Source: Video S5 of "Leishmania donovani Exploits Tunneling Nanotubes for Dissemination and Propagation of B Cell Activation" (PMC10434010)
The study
The authors purify naive B cells from mouse spleens, expose them to Leishmania donovani in culture, and study contacts between parasites and B cells, contacts among B cells, and B cell activation.

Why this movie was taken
It belongs to a comparison of parasite forms and species. Promastigotes (the form grown here in axenic culture, without host cells) were incubated with fresh serum from Rag1-/- mice (opsonized), washed, and added to B cells. It is a single-panel, greyscale, live transmitted-light movie with no fluorescent marker visible. The frames carry no labels, clock or scale bar; frame interval, duration and scale are not stated.

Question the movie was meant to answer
When B cells are cultured with serum-treated promastigotes, do the B cells change their shape, their surface or their contacts with each other and with the parasites?

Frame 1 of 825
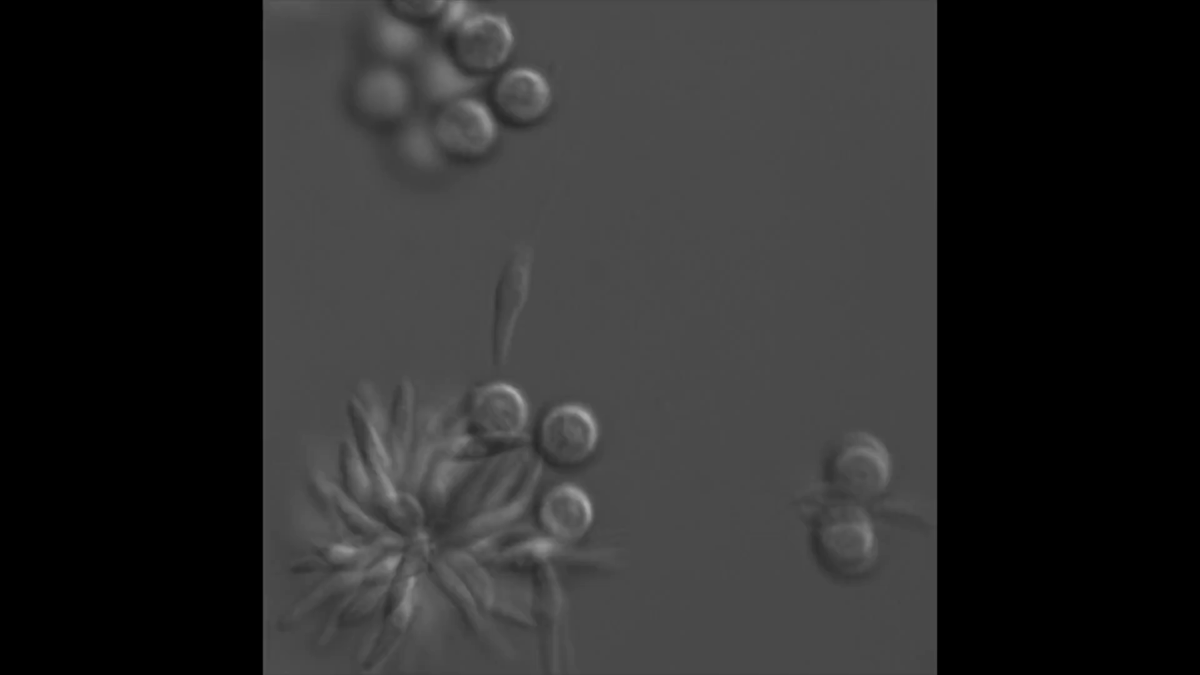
Two cell types share this culture: naive mouse B cells, small and round, and Leishmania donovani promastigotes, spindle-shaped parasites that swim by a flagellum at their front end. Serum from Rag1-/- mice contains no antibody because these mice lack B and T cells, but it still supplies complement. Parasites washed after this treatment therefore probably carry C3 fragments, which B cells can bind through the complement receptors CR1 and CR2 (CD35 and CD21). The experiment asks whether meeting such a coated surface alters B cell shape, membrane activity or adhesion; nothing here marks the coat or the receptors directly.

At the start the B cells look resting, with nearly spherical outlines and no obvious protrusions or leading edge. Many promastigotes radiate from a common centre in a rosette. Promastigotes in culture form rosettes with their flagella turned inward, though serum proteins might also have clumped these. Three B cells sit at the rosette's edge, at least two apparently touching parasites, and a pair farther away seems to have a parasite lodged between its cells. Another group of B cells, stacked through several focal depths, is already clustered without a clearly visible parasite, so B cell grouping at this point cannot be credited to parasite contact. One frame cannot distinguish firm attachment from chance proximity.

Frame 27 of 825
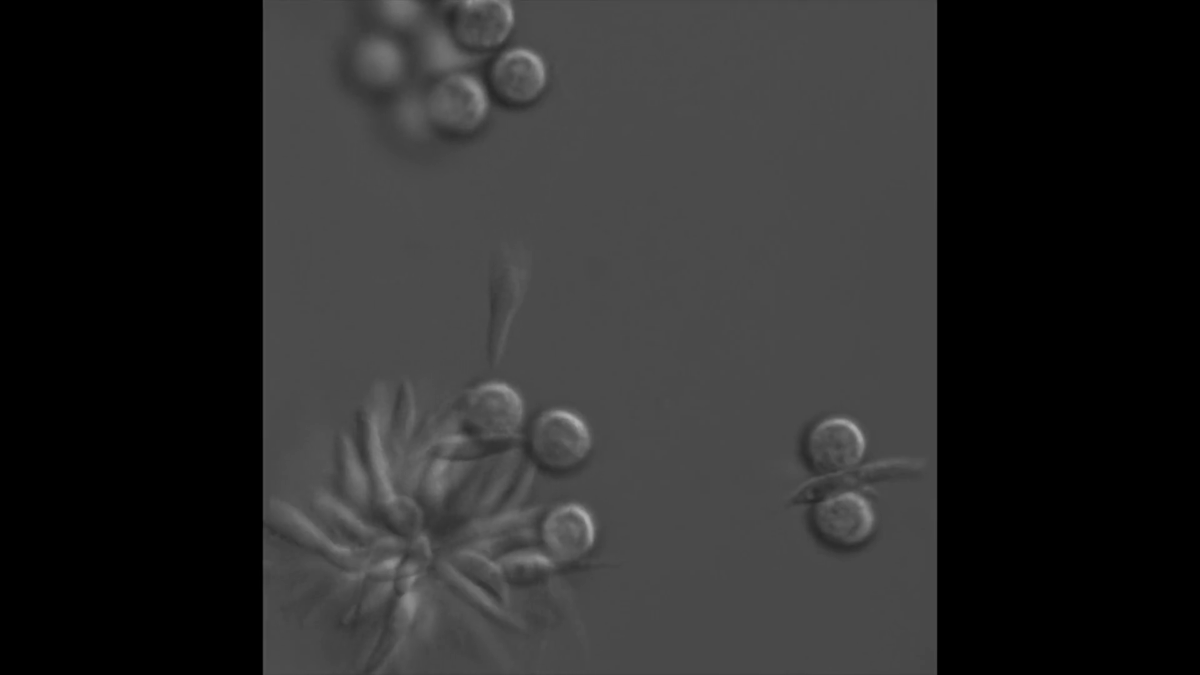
The B cells at the rosette stay with their parasites without responding visibly: all three remain round, with no ruffles or leading edge. The lowest one moves away from its neighbour by a fraction of a cell diameter, and the plump promastigote beneath it shifts the same way. This shared movement favours attachment over chance proximity, though crowding could push both together. The rosette keeps its centre while individual parasites swing and re-angle, probably through flagellar beating and body flexing by cells tethered at one end.

The separate pair settles early into the focal plane, confirming that a promastigote lies between the two B cells. All three then hold their arrangement, as expected if one parasite bridges two B cells, perhaps through C3 fragments and complement receptors. Other surface ligands could do the same. The existing B cell cluster shifts as a unit away from the rosette, so its cells seem to cohere, with no sign of new recruitment.

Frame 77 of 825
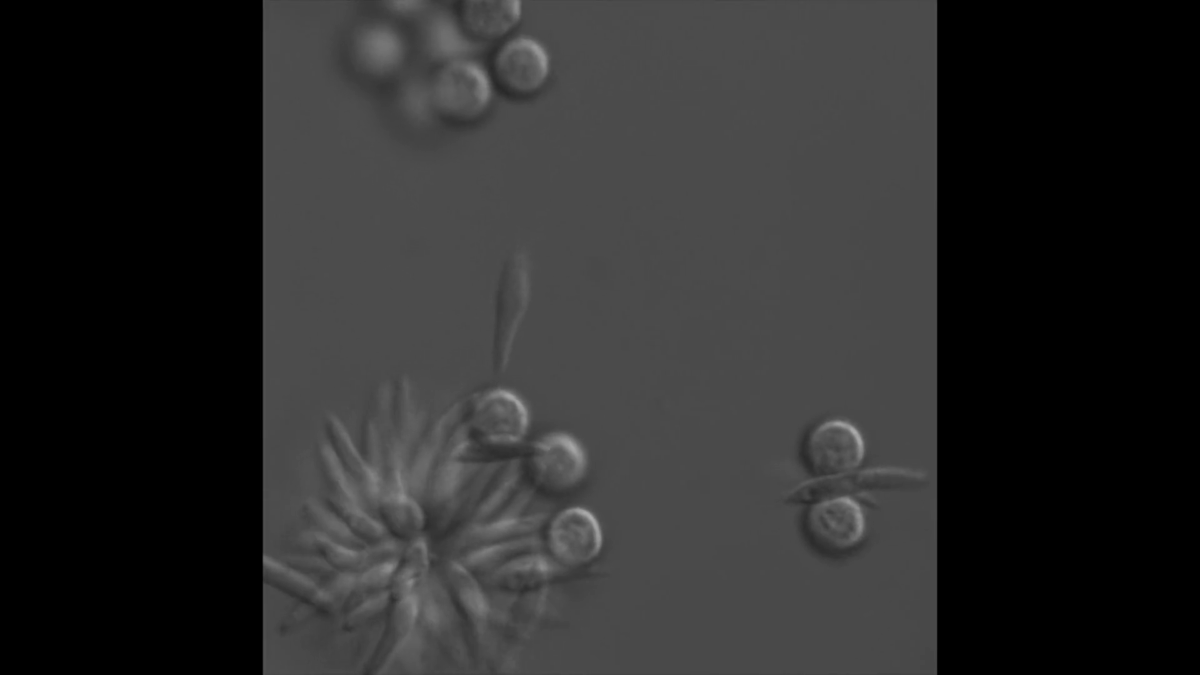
A second bridge between B cells seems to be forming at the rosette. The promastigote under the upper B cell now lies along that cell's lower surface, and its dark tip overlaps the edge of the middle B cell, which has moved down alongside it and partly out of focus. Stacking at different depths could mimic part of this contact. The middle cell puts out no leading edge, so the parasite's beating or the shifting rosette probably moved it, rather than crawling. It also narrows the gap to the lowest B cell, so the earlier separation was not a lasting trend.

The promastigote above the upper B cell keeps its narrow end pointed at that cell and shifts with it instead of swimming off, which suggests a tether at that end, perhaps the flagellum. The separate pair stays joined through its parasite while the lower cell shifts slightly. The B cells remain essentially round without visible ruffles, so adhesion so far precedes any visible shape response. The distant cluster again drifts as a unit and gains no cells.

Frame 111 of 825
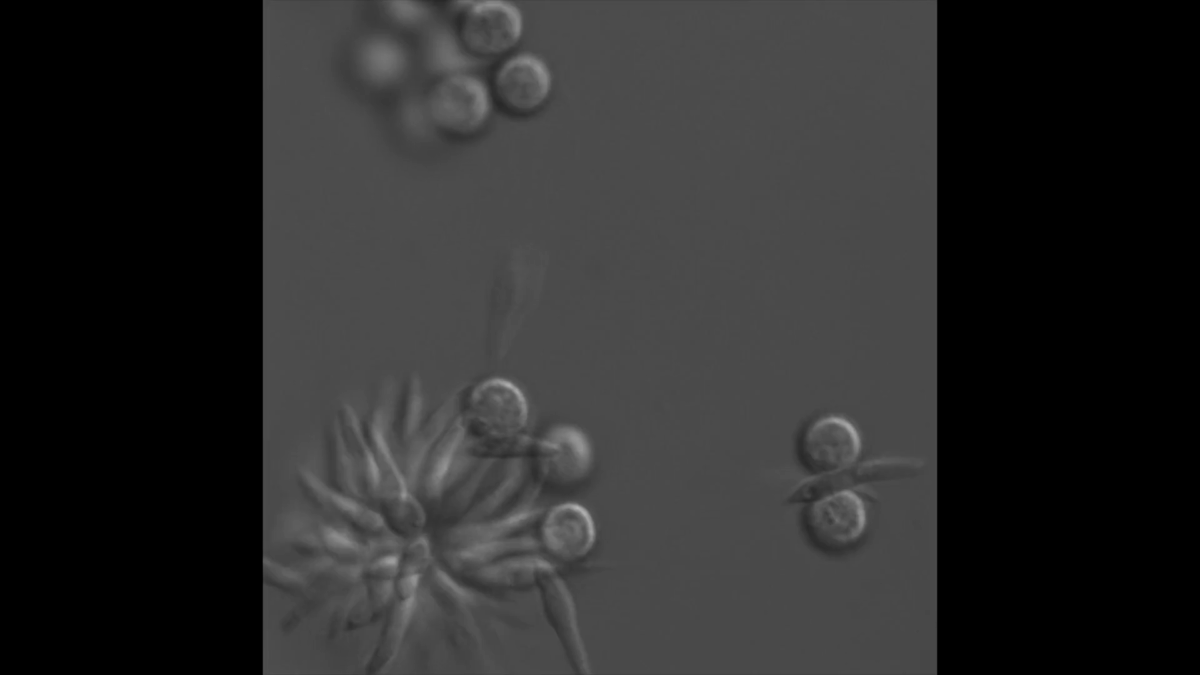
The bridge at the rosette now looks more like real adhesion than chance stacking. The middle B cell first dips and then rises, yet the promastigote's tip stays over its edge throughout. The upper B cell lifts into sharper focus and moves slightly away from the middle one, while its lower margin still overlaps the parasite's body. A flexible tether would allow this tilting, though different depths still obscure the exact contacts.

The promastigote above the upper cell tilts out of focus but stays aimed at it, consistent with attachment at one end. Below the lowest B cell, another parasite swings into focus about halfway through, its near end staying beside the plump promastigote; whether it touches the B cell is unclear.

The distant cluster now drifts back toward the rosette as a unit, so its earlier retreat was probably passive movement. The separate pair remains bridged. None of the B cells shows clear ruffling or spreading, so the visible motion is still mostly parasite beating and tethered cells being carried.

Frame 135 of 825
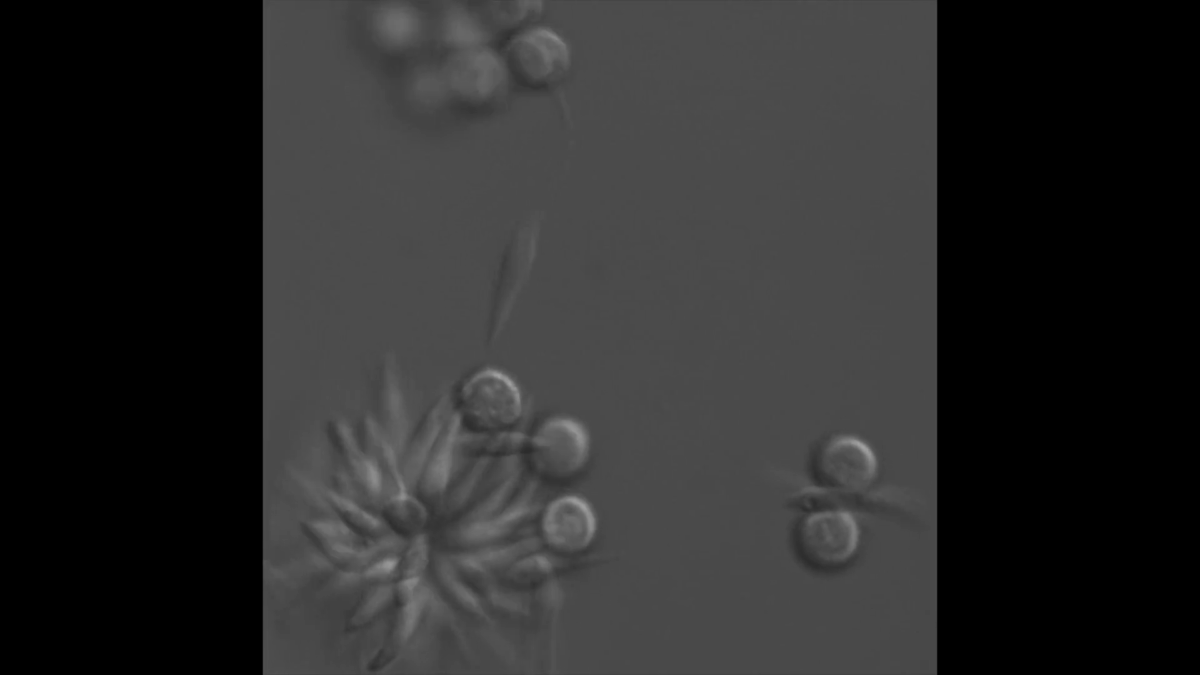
The B cell cluster may itself be tethered to a promastigote. As the cluster shifts away from the rosette and its focus changes, a fine filament appears below its lowest B cell and lines up with the far end of the parasite above the rosette. It is probably that parasite's flagellum, although a second parasite's flagellum or a thin B cell process remains possible. If so, the end pointing at the upper rosette B cell is the rear of the parasite, not the flagellum as I suggested earlier, and the cluster cannot be assumed parasite-free.

The separate pair now turns clockwise together with its parasite: the upper cell moves one way, the lower cell the other, and the parasite tilts to match. This is strong support for adhesion on both sides. At the rosette, the middle B cell keeps the promastigote's tip over its edge, but the upper cell rises until it barely meets the parasite's body, so that side looks weaker. The B cells stay round, without evident ruffling.

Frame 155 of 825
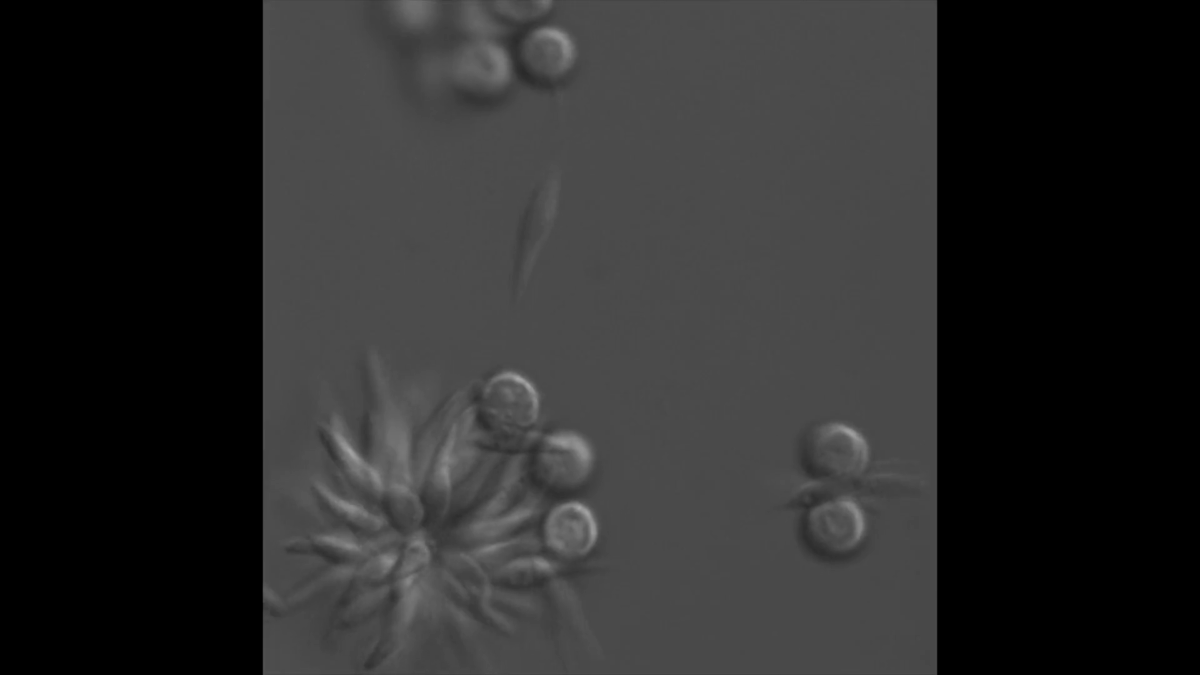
The promastigote above the rosette is most likely held by its flagellum to the B cell cluster. It darts about one and a quarter body lengths toward the cluster in two jumps. First its front end joins the filament in one continuous line to the lowest B cell; then, around frame 143, the front reaches that cell's edge and the filament disappears, as a flagellum folded against or under the cell would. The parasite rebounds by most of a body length almost at once, and the filament returns faintly, still pointing to that cell. Its narrow rear end meanwhile swings well clear of the upper rosette B cell, so my earlier idea of a tether there now looks wrong. The flagellum's tip cannot be resolved, so its grip on the B cell surface remains inferred.

The upper rosette B cell shifts back toward the middle one and again overlaps the promastigote between them, so its apparent loosening was temporary. Its lower margin looks uneven there, but the overlying parasite could produce that.

The separate pair reverses its turn, rocking counterclockwise with its parasite, as a passively moved but adherent unit would. The B cells otherwise stay round, without clear ruffling or new recruitment.

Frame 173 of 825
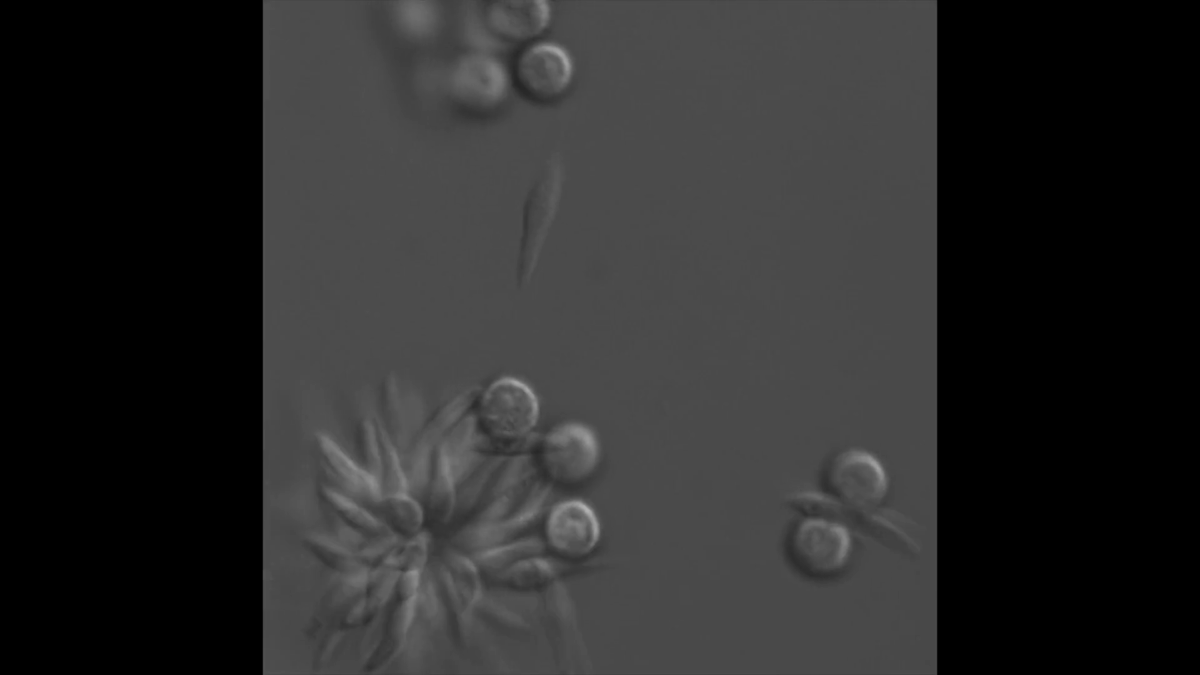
The separate pair is behaving as one mechanical unit, which strengthens the case for adhesion through its parasite bridge. After staying nearly still for most of the interval, the two B cells swing quickly clockwise late on and shift sideways together. The parasite material between them tilts the same way, and the cells' spacing hardly changes. Parasite beating or fluid motion probably supplies the force, since neither B cell forms a leading edge. The ends projecting from the two sides could belong to more than one promastigote, so a single-parasite bridge is less certain than I implied.

The cluster drifts toward the rosette while its presumed flagellum-tethered parasite moves up slightly, narrowing the gap. The connecting filament is lost from view, so a slack or out-of-focus flagellum fits, but detachment cannot be excluded.

At the rosette, the upper B cell's lower margin looks smoother, so its earlier unevenness was probably parasite overlap. The middle cell shifts slightly but keeps the promastigote's tip over its edge. No B cell clearly spreads or ruffles.

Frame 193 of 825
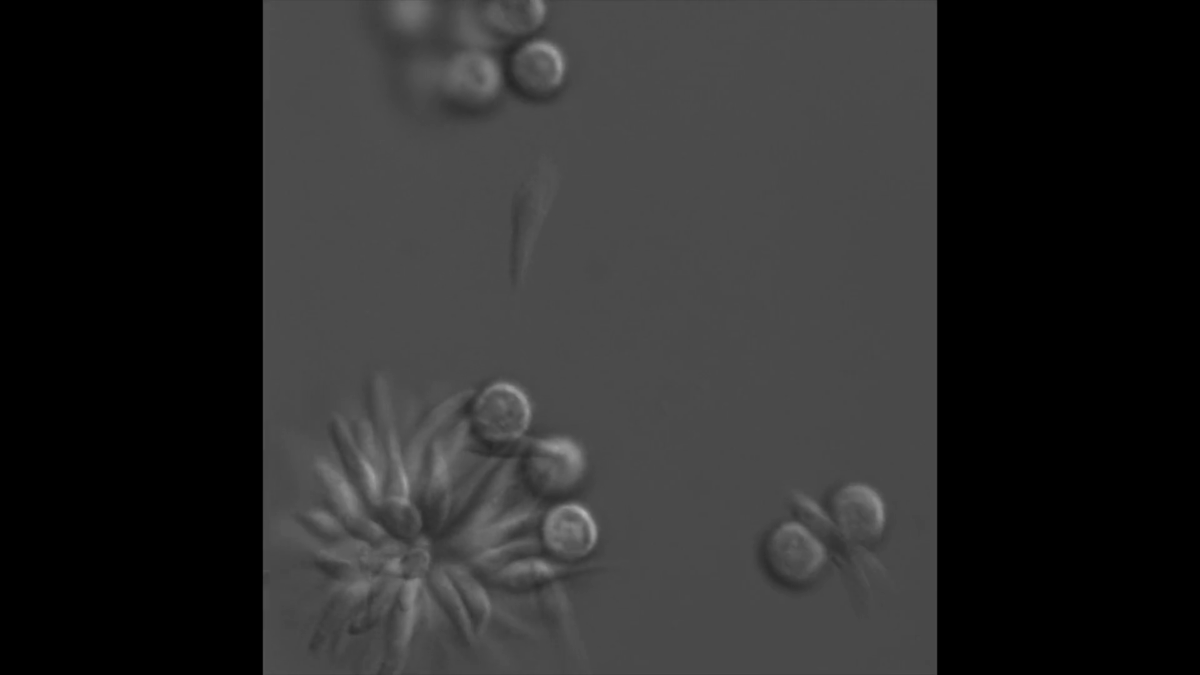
The paired B cells swing through their largest turn so far, about 30 degrees clockwise, while staying bound to the parasite material between them. They hardly move for roughly the first half, then turn quickly: the upper cell sinks, the lower cell moves toward the rosette, and the parasite bodies steepen by a similar angle, with little change in cell spacing. Loose neighbours would probably slide apart, so adhesion on both sides is well supported. Two narrow ends now diverge below the pair, making two promastigotes more likely than one. Their beating could supply the torque, though fluid motion could too.

At the rosette, the middle B cell swings under the upper one and closes on the lowest without clearly touching it. Its spacing from the upper cell holds and the promastigote tip stays over it, so that bridge seems to act as a hinge.

The cluster and the parasite below it drift slightly together, consistent with a tether, but the upper rosette cell shifts similarly, so common drift may explain this. No B cell clearly ruffles or spreads.

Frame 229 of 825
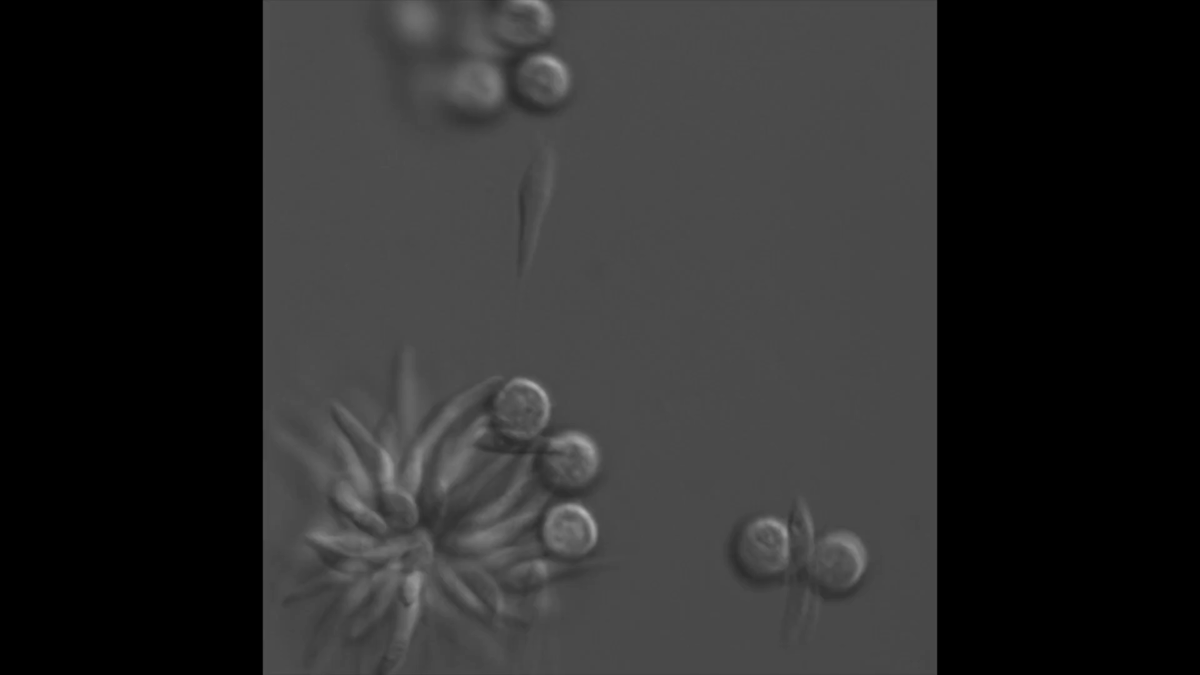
The bridged pair makes its largest turn yet, about 40 degrees clockwise, with its B cells still held either side of the parasite material. The turn comes in steps, pausing and slightly reversing before a quick final swing. The parasite body between them turns upright while the cells' spacing barely changes. Two narrow ends separate again below, favouring two promastigotes. Adhesion at both faces is probably driving this shared motion, with beating or fluid flow supplying the force.

At the rosette, the upper and middle B cells shift outward while the lowest stays put. A long promastigote reaches out from the rosette alongside the upper cell, and its outer end follows that cell's side. This suggests direct attachment, probably by the parasite's rear if its flagellum faces inward. The middle cell comes into focus with the bridging promastigote's tip still across it.

The cluster and its presumed tethered parasite move closer together, but no continuous flagellum resolves now. The clearly focused B cells remain round, without evident spreading or ruffling.

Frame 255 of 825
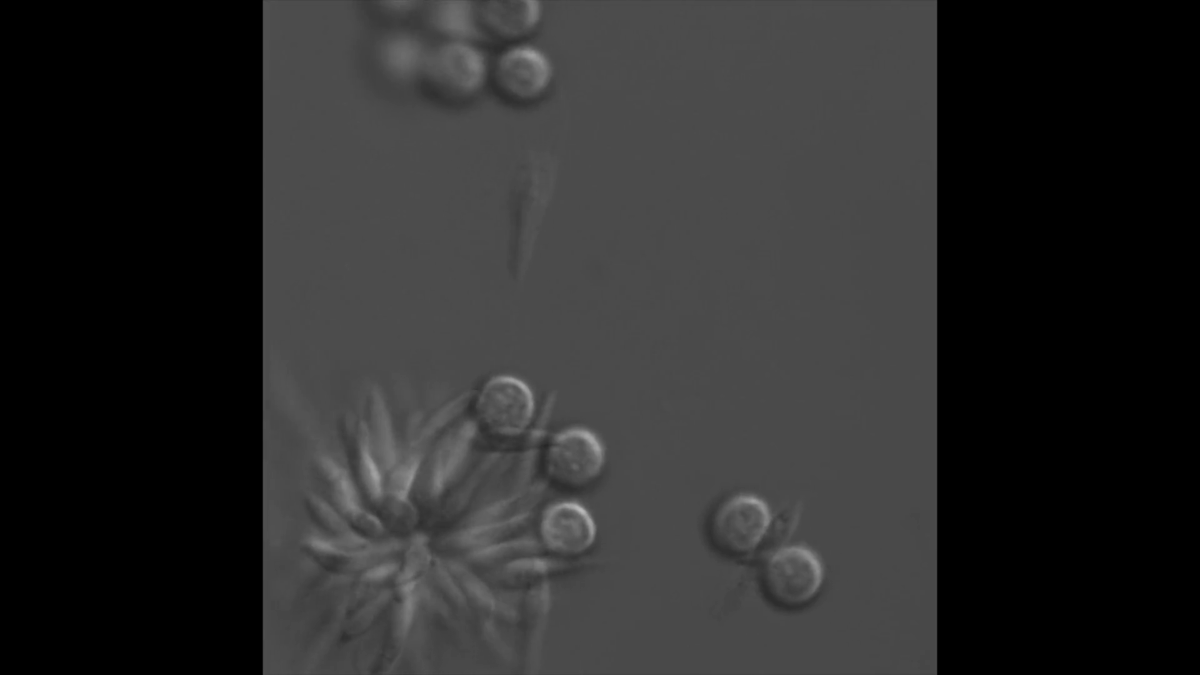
The bridge between the upper and middle rosette B cells is now being pulled, and it holds. The upper cell shifts inward and the gap widens by about a quarter of a B cell diameter. The promastigote's tip slides back until it only meets the middle cell's edge, while more of its body lies under the upper cell. So the contact on the middle cell is mobile or weaker, not fixed. The long rosette promastigote keeps its outer end on the upper cell as that cell moves, supporting attachment there. Another narrow parasite comes into focus between the two cells, without clear contact.

The separate pair turns another 35 degrees or so clockwise, mostly in one quick burst, with its parasite tilting to match.

The cluster moves away while its presumed tethered parasite barely follows. A faint line rises past the lowest B cell, so a slack flagellum is possible, but the tether is less certain. The B cells remain round; the upper cell's uneven lower margin again coincides with parasite overlap.

